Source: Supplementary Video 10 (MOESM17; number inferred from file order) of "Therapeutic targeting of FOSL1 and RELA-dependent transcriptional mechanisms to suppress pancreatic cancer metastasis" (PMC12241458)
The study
The authors treat human pancreatic ductal adenocarcinoma cell lines with TNFα (an inflammatory cytokine), EGF (a growth factor), both or vehicle, and measure gene expression and cell movement in culture.

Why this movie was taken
It is part of a single-cell tracking migration assay extended to additional cell lines. It shows BxPC3 cells treated with TNFα and EGF together; a companion movie shows BxPC3 with vehicle. Single panel, dark background. The grey-white signal is the imaged cells; the text available does not say what label is used. Coloured outlines and lines appear to be overlays from the automated cell tracking software, with colours probably separating individual tracks rather than reporting a marker. There are 145 frames, with no printed clock or scale bar. For AsPC-1 cells the paper states one image every 15 min over 48 h at ×10; whether this applies here is unsure, as 145 frames at 15 min would span 36 h.

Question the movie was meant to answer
How do individual BxPC3 cells move over time when TNFα and EGF are both present, for comparison with vehicle?

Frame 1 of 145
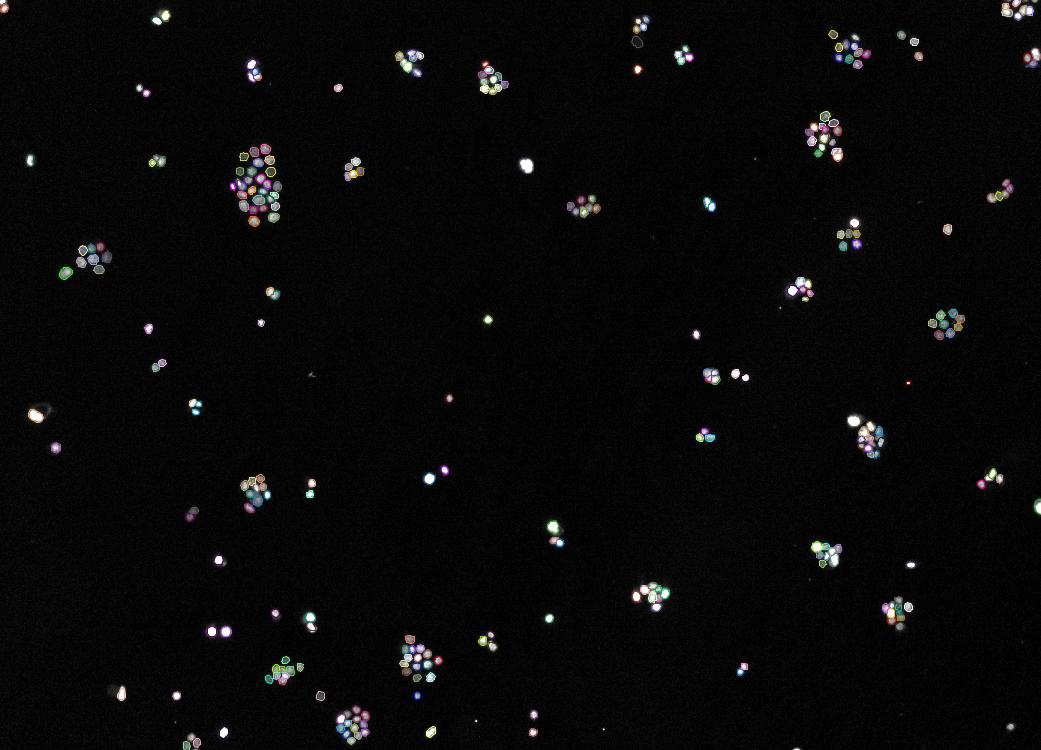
BxPC3 cells are pancreatic carcinoma cells that keep much of their epithelial character, and here they sit as small islands of a few to about thirty cells, with singles and pairs between them. The signal is probably nuclear: within an island the rounded bodies are separated by dark gaps, as expected if unlabelled cytoplasm fills the space between nuclei of touching cells. The islands may be clones grown from single cells or clumps that settled together at plating; one frame cannot say.

In epithelial cells generally, E-cadherin junctions hold neighbours together and limit individual movement. EGF, through EGFR, drives ERK and PI3K signalling, which promotes actin-based protrusion, junction loosening and division. TNFα activates NF-κB and inflammatory genes, and can reinforce motility or, in some settings, trigger death. BxPC3 is known to carry wild-type KRAS, so its pathway activity may depend more on EGFR input than in KRAS-mutant lines. The experiment asks whether both cues together make cells move more, and perhaps leave their islands.

At this starting point most grouped cells remain clustered, and wide empty ground lies between islands. Some compact, very bright cells, alone or at island edges, are probably rounded, either loosely attached, mitotic or dying. Movement cannot yet be judged.

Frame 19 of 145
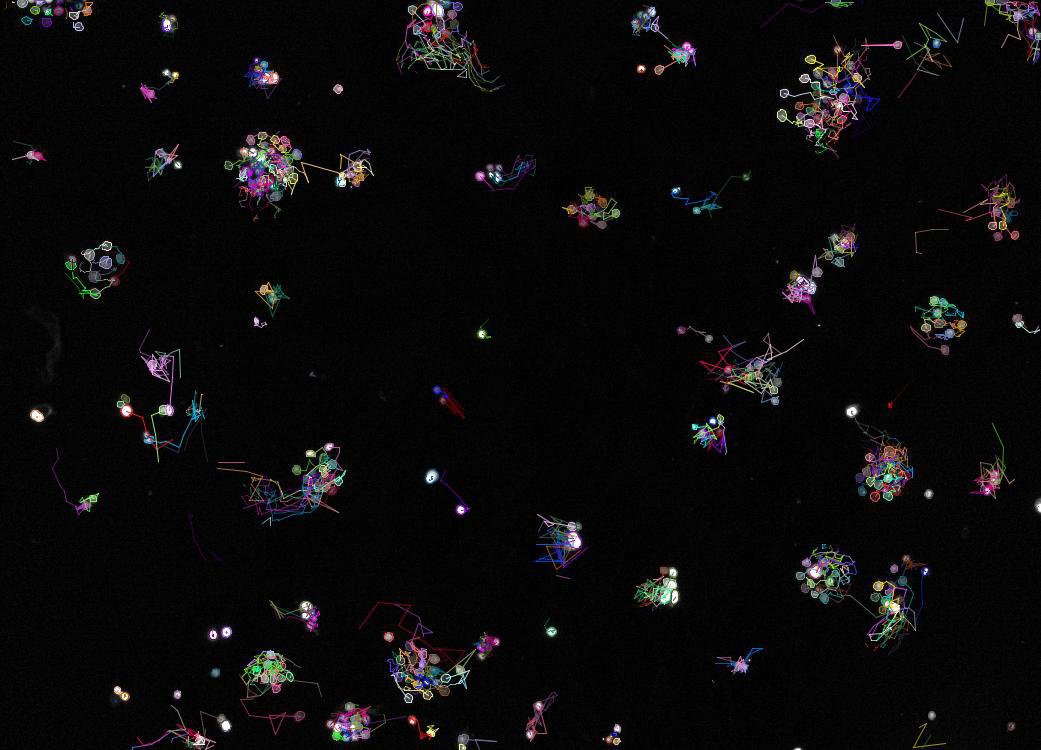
BxPC3 cells are already motile, but mostly as groups: the islands travel, collide and fuse rather than shedding cells. Two islands near the upper edge meet within the first several frames, then move off together, leaving roughly parallel tracks. Two islands at upper right also join, and one at lower left migrates into a neighbouring pair. Such coordinated travel suggests that cell-cell adhesion persists while the cells pull on the substrate. Islands can therefore grow by fusion, not only by clonal division.

Within several islands, nuclei become dimmer and more widely spaced, probably because the cells flatten and spread; their tangled tracks suggest neighbour exchange, although some long straight segments may be linking errors. A very bright body near the centre that looks single at first resolves into about five nuclei by frame 14 and then creeps away, so it was probably a clump settling and spreading. A touching pair to its right becomes three separate bodies by about frame 15, consistent with one division. Lower down, one bright clump swings by several nuclear diameters between frames without getting anywhere, so it is probably tethered or barely attached. Several bright, isolated cells hardly move and are probably poorly spread or dying.

In the companion vehicle field, only a couple of islands travel over the same frames and most hold their places.

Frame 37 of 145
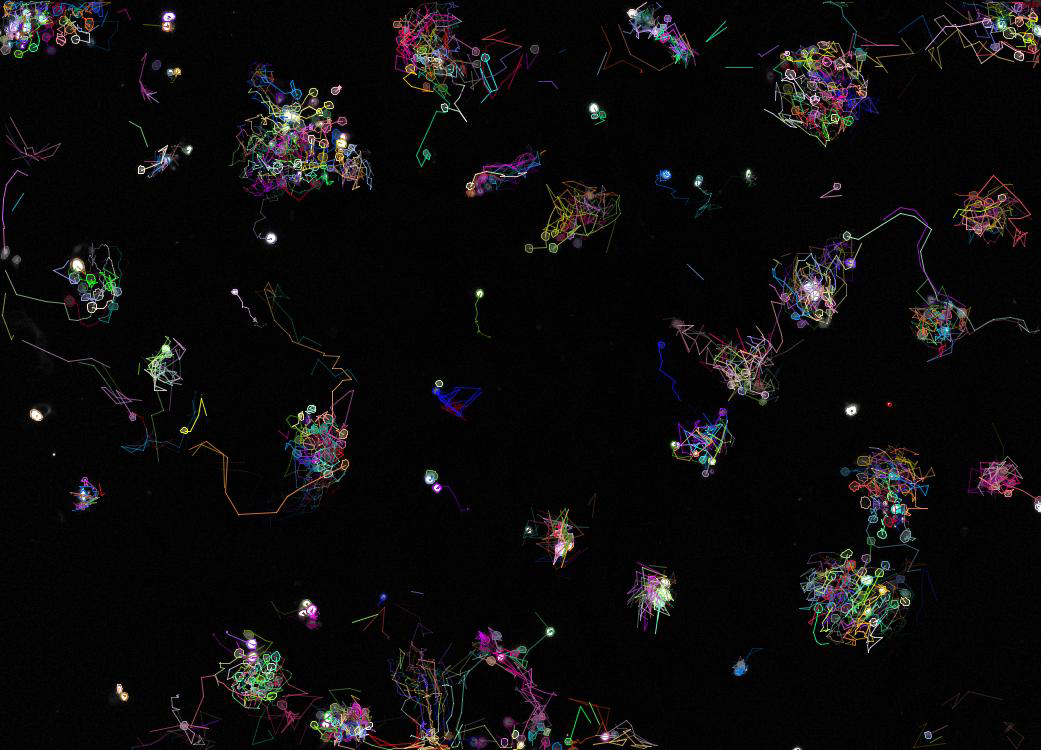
BxPC3 cells keep consolidating into fewer, larger islands, and the free cells between them travel furthest. The big upper-left island absorbs small groups from its side and from above, the two neighbouring islands right of centre become one, and the lower-right pair merges by about frame 28, with nuclei from the island above then reaching toward it. Contact therefore tends to be lasting, probably because new cadherin junctions form faster than protrusive pull breaks them.

Small parties also change address: a small group and a separate wanderer both join the island left of centre. Near the right edge, two parallel tracks leave one island and arc to another, and one cell detaches from a small central island. That softens my earlier "rather than shedding cells": a few do escape, but no island scatters.

The island at the bottom moves as a stream out of view. Nuclei inside islands mostly shuffle locally, so long net displacement seems to require freedom from neighbours or whole-group travel. Several bright, isolated cells still barely move.

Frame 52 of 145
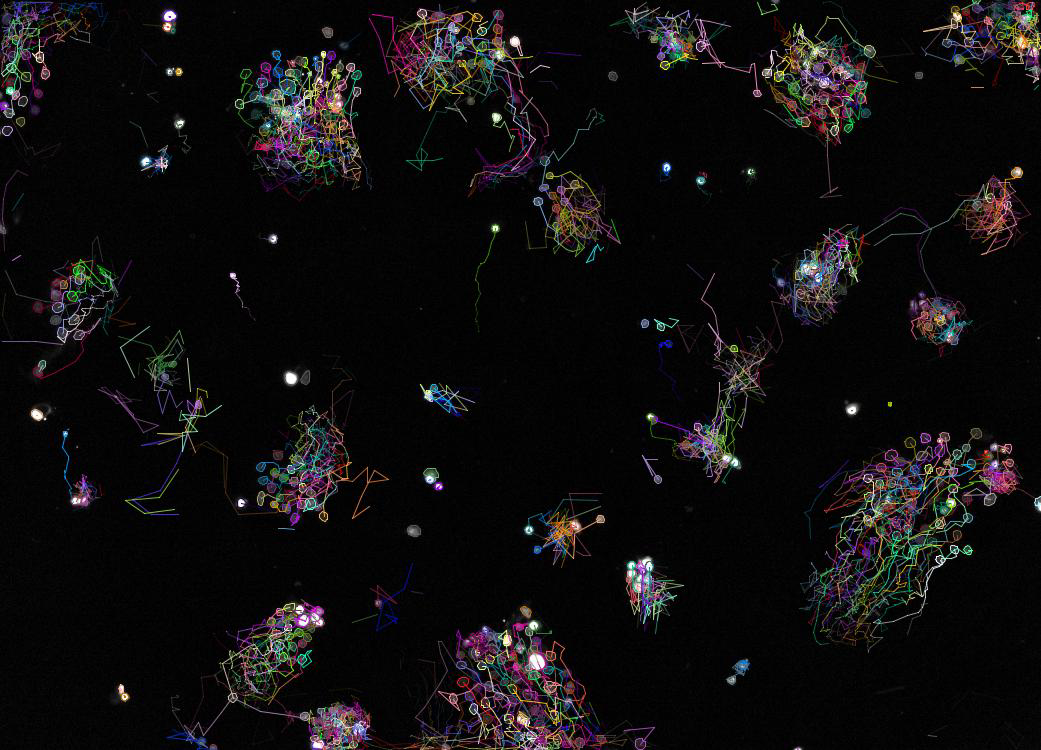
BxPC3 islands now migrate as polarised sheets, and fusion seems to set some of them moving. After the two lower-right islands join by about frame 42, their nuclei advance together toward the upper right, leaving long, nearly parallel tracks, and by frame 52 the front reaches the small island by the edge. In other epithelia, pulling through cadherin junctions aligns Rac-driven protrusion between neighbours, and EGFR-ERK activity waves can guide the sheet; either may operate here, but neither is visible.

A small group at upper centre travels up to join the island above, and a sheet at the bottom moves back upward into view, so the earlier outflow there was not a lasting direction.

Contact is less durable than I suggested: the island right of centre largely empties between frames 42 and 52. Most of its nuclei stream down to the adjoining cluster, while a few leave the opposite way. Its junctions were probably weak enough for opposing pulls to part it. The isolated bright cells mostly stay put.

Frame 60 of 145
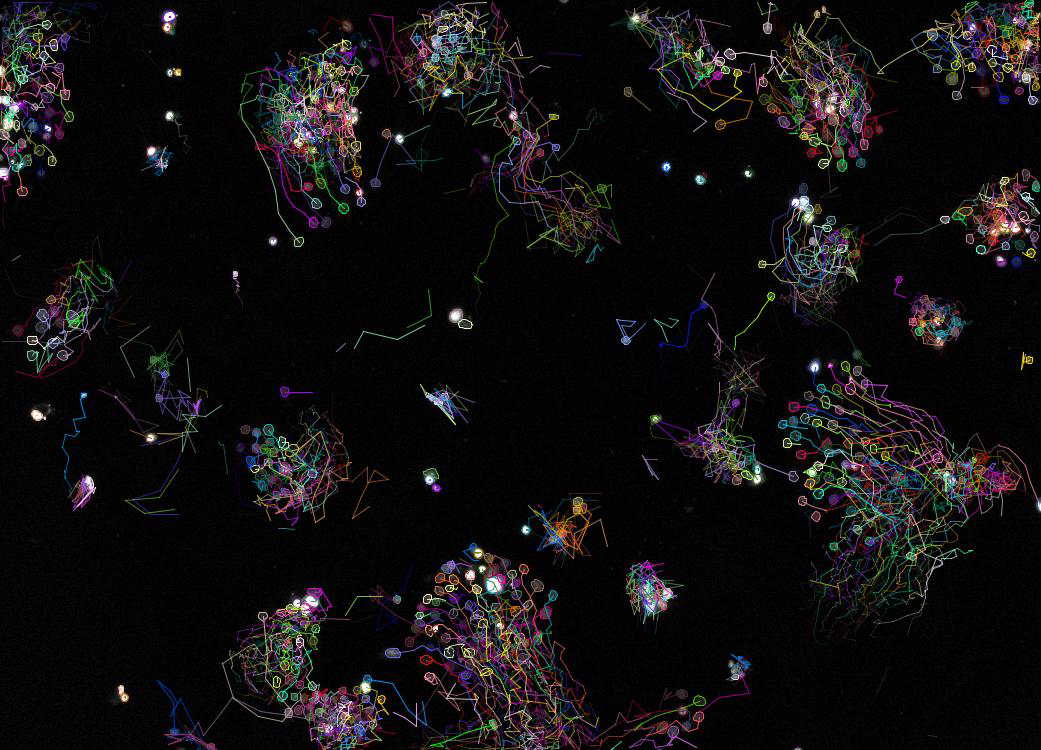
BxPC3 sheets can repolarise as a unit. The large lower-right sheet, which had been advancing toward the upper right, swings toward the upper left, and its nuclei keep their relative order along parallel, curving tracks. The turn follows contact with the small island at the edge, so contact may have suppressed protrusion there while free margins took the lead. That is a guess, since lamellipodia are not visible. The bottom sheet keeps advancing, and the upper-left island now sends a multicellular stream downward, so directions differ and no shared gradient is evident.

The compact bright cells are less fixed than I said. One beside the lower-right sheet stays still until the front arrives, then moves just ahead of it, probably a weakly attached cell being pushed. Another bright pair, left of centre, travels faster than any sheet, perhaps drifting. Others swing around the right-of-centre island along its curving tracks, probably carried by neighbours. A few singles still migrate between islands.

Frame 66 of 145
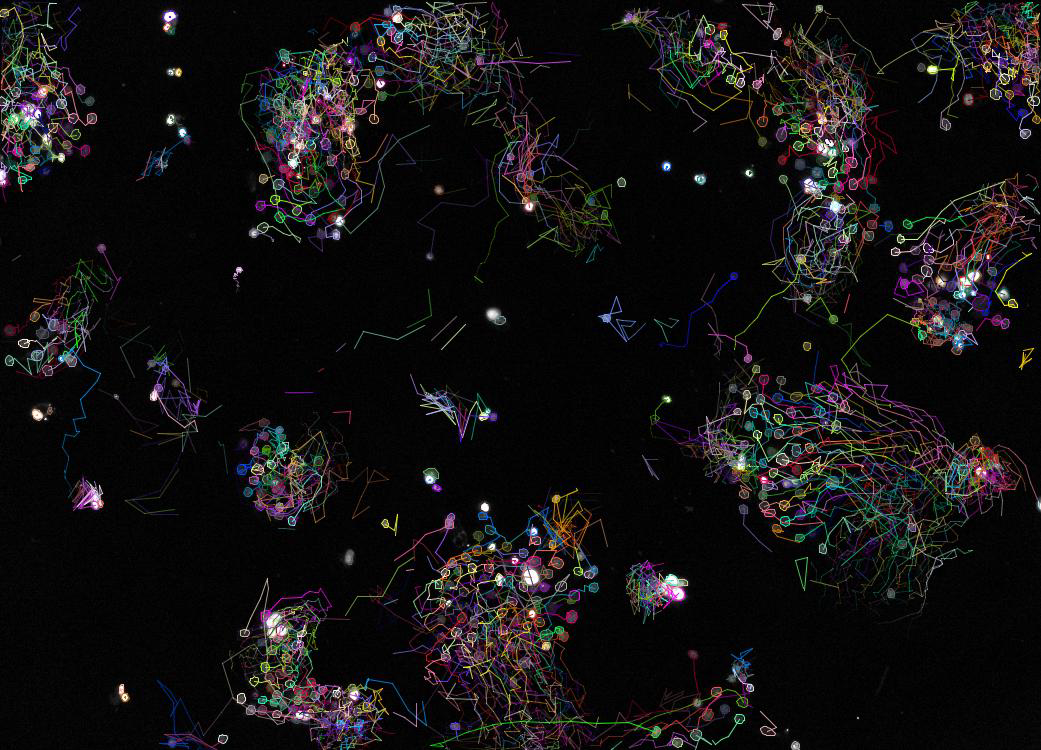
BxPC3 islands enter another burst of collisions, this time with whole sheets as the moving partners. The right-edge island travels down and toward the centre, engulfing its stationary small neighbour by about frames 63-64. The upper-right island moves down onto the island below it, forming a continuous column, and the bottom sheet reaches the small island above its front. Intact islands thus need not be recruited cell by cell. Roughly twice as many nuclei are now detectable as in the first ten frames, so division, probably helped by arrivals through the borders, is enlarging these sheets.

The large lower-right sheet straightens its turn and heads directly into the cluster right of centre by frames 64-66. Its nuclei seem to have vacated the ground behind, while a compact group remains at the edge. That favours separation after contact, consistent with contact-suppressed protrusion but not proof of it; the edge group probably adhered more strongly to the substrate than to the sheet.

One cell leaves this sheet's upper margin and joins the small island above, so exchange continues without scattering. The bright cell ahead of the front departs upward as the sheet goes sideways, which weakens my pushing explanation and suggests loose attachment or drift.

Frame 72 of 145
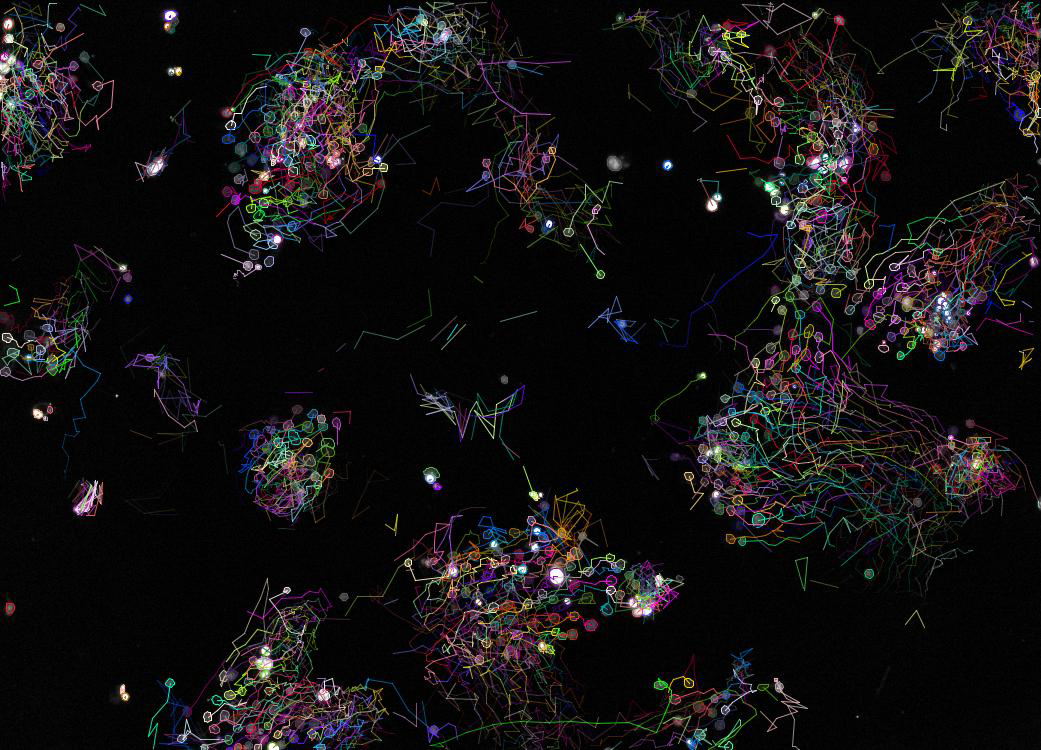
BxPC3 sheets again change direction after contact, and the turns now knit neighbouring islands together. Once the lower-right sheet has run into the cluster right of centre, nuclei on its upper flank bend from sideways to upward travel. By frames 70-72 they form a narrowing stream that nearly closes the gap to the column above. Nuclei at the right-edge island's front advance toward the same gap. The bottom sheet also turns sideways and reaches the compact island beside it by about frames 69-70, while that island stays put. Blocked protrusion at the contact, with free margins taking the lead, probably explains both turns, although traction from a few leader cells would look similar.

The compact group at the right edge still holds its place, which supports firmer anchorage there. One large, bright, blurred body sweeps in a fast arc across empty ground, crossing wider distances per frame than any sheet. It is probably a detached, floating cell, so such movement should not count as migration.

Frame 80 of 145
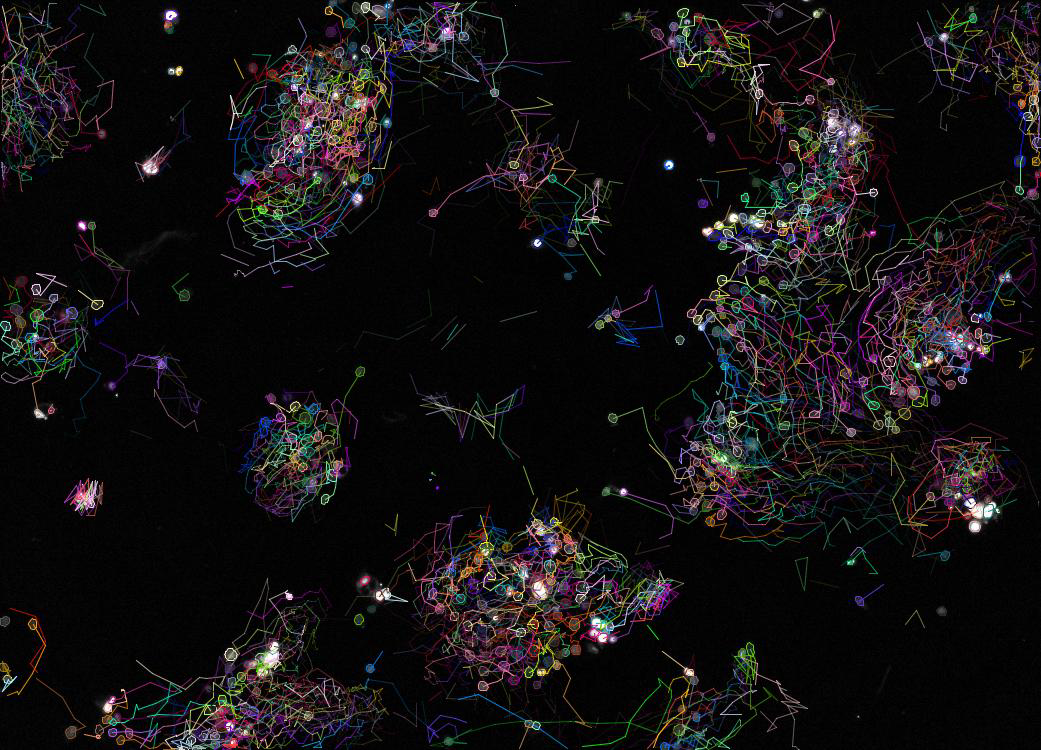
The right-hand BxPC3 islands complete the join foreshadowed last time and then redirect their outward movement. Nuclei of the upward stream meet the column above by about frames 73-75, and the right-edge island's front closes in from the other side. After that meeting, its leading nuclei bend from sideways to downward and gather along the lower free margin, while nuclei on the opposite flank spread into open ground. This repeats the turn-after-contact pattern, although pull from free-edge leaders still explains it equally well. The compact right-edge group again stays behind.

The bottom sheet draws in the compact island it reached: that island's bright cells move back along the sheet's lower edge by frame 80, so its resistance was temporary. The upper-left island withdraws its downward stream, and curved tracks around its margin suggest circulation, as seen in other confined epithelia. The neighbour at the left edge largely leaves view.

A bright clump appears abruptly beside the right-edge group at frame 79, so it probably drifted there.

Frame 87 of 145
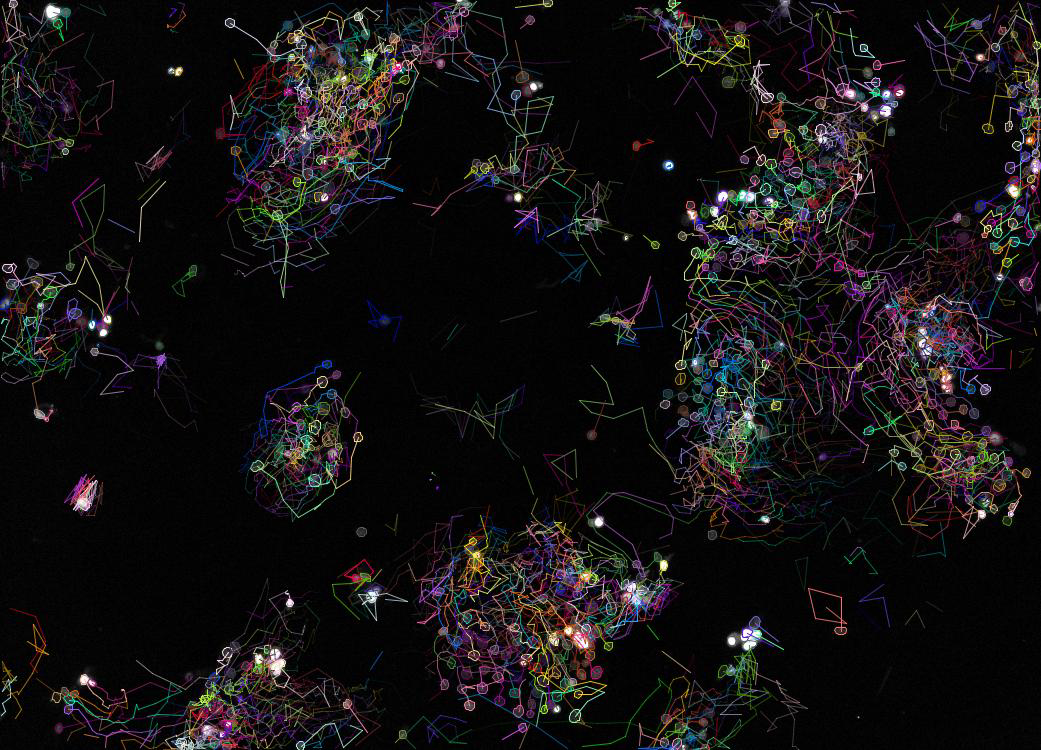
The right-edge BxPC3 island turns its downward swing into another fusion: nuclei at its lower margin file toward the compact group it had left alone and form a continuous band with it by about frame 85. That group still barely shifts, so firm anchorage need not prevent it from joining a moving neighbour.

Across the gap, the upward stream curls outward and then down along its free flank, laying nested, arching tracks. Few nuclei remain between the two downward-moving sides. The join I called complete is therefore thinning, with a connection mainly near its upper end. Opposing pull from the free margins is a likely cause, although contact-suppressed protrusion in the middle would also fit.

The bottom sheet reverses again, its nuclei spreading along the lower margin. At the far upper right, nuclei extend down toward the right-edge island.

The bright clump leaves the compact group and crosses empty ground within a few frames to a small bottom group, supporting passive drift of loosely attached cells.

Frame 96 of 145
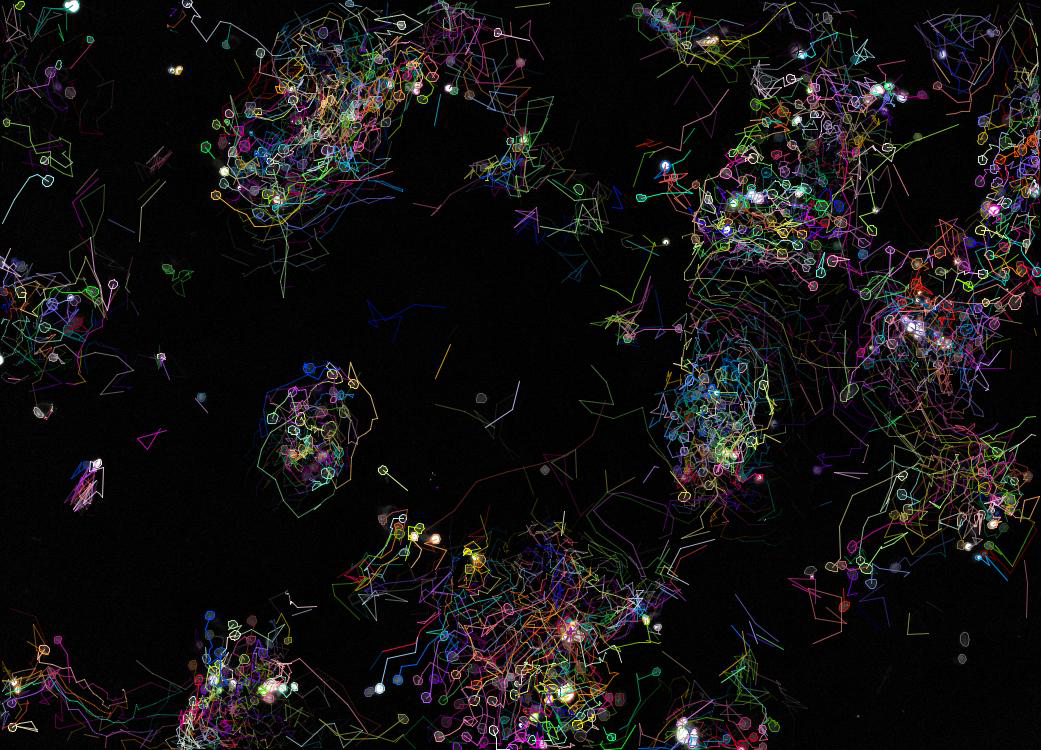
The right-hand BxPC3 network now pulls itself apart. Nuclei of the downward-curling stream gather into a compact cluster, while the column above holds its own lower margin, leaving old tracks but almost no nuclei between them by frame 96. The right-edge band also thins: some nuclei move up to join the far upper-right island, while the lower group spreads down and outward. My "complete" join was thus transient. Opposing traction probably exceeds junction strength here; contact-suppressed protrusion could contribute.

The bottom sheet advances downward as a body, and its former upper half empties, so its last reversal has persisted. A lone cell from the gap above travels steadily to the small group beside this sheet, arriving near frame 93; free cells are still recruited.

The bright clump swings up, touches the sheet's flank near frame 91, then departs to the bottom group. Brief contact without capture favours weak adhesion, probably in unhealthy cells, though no death marker confirms that.

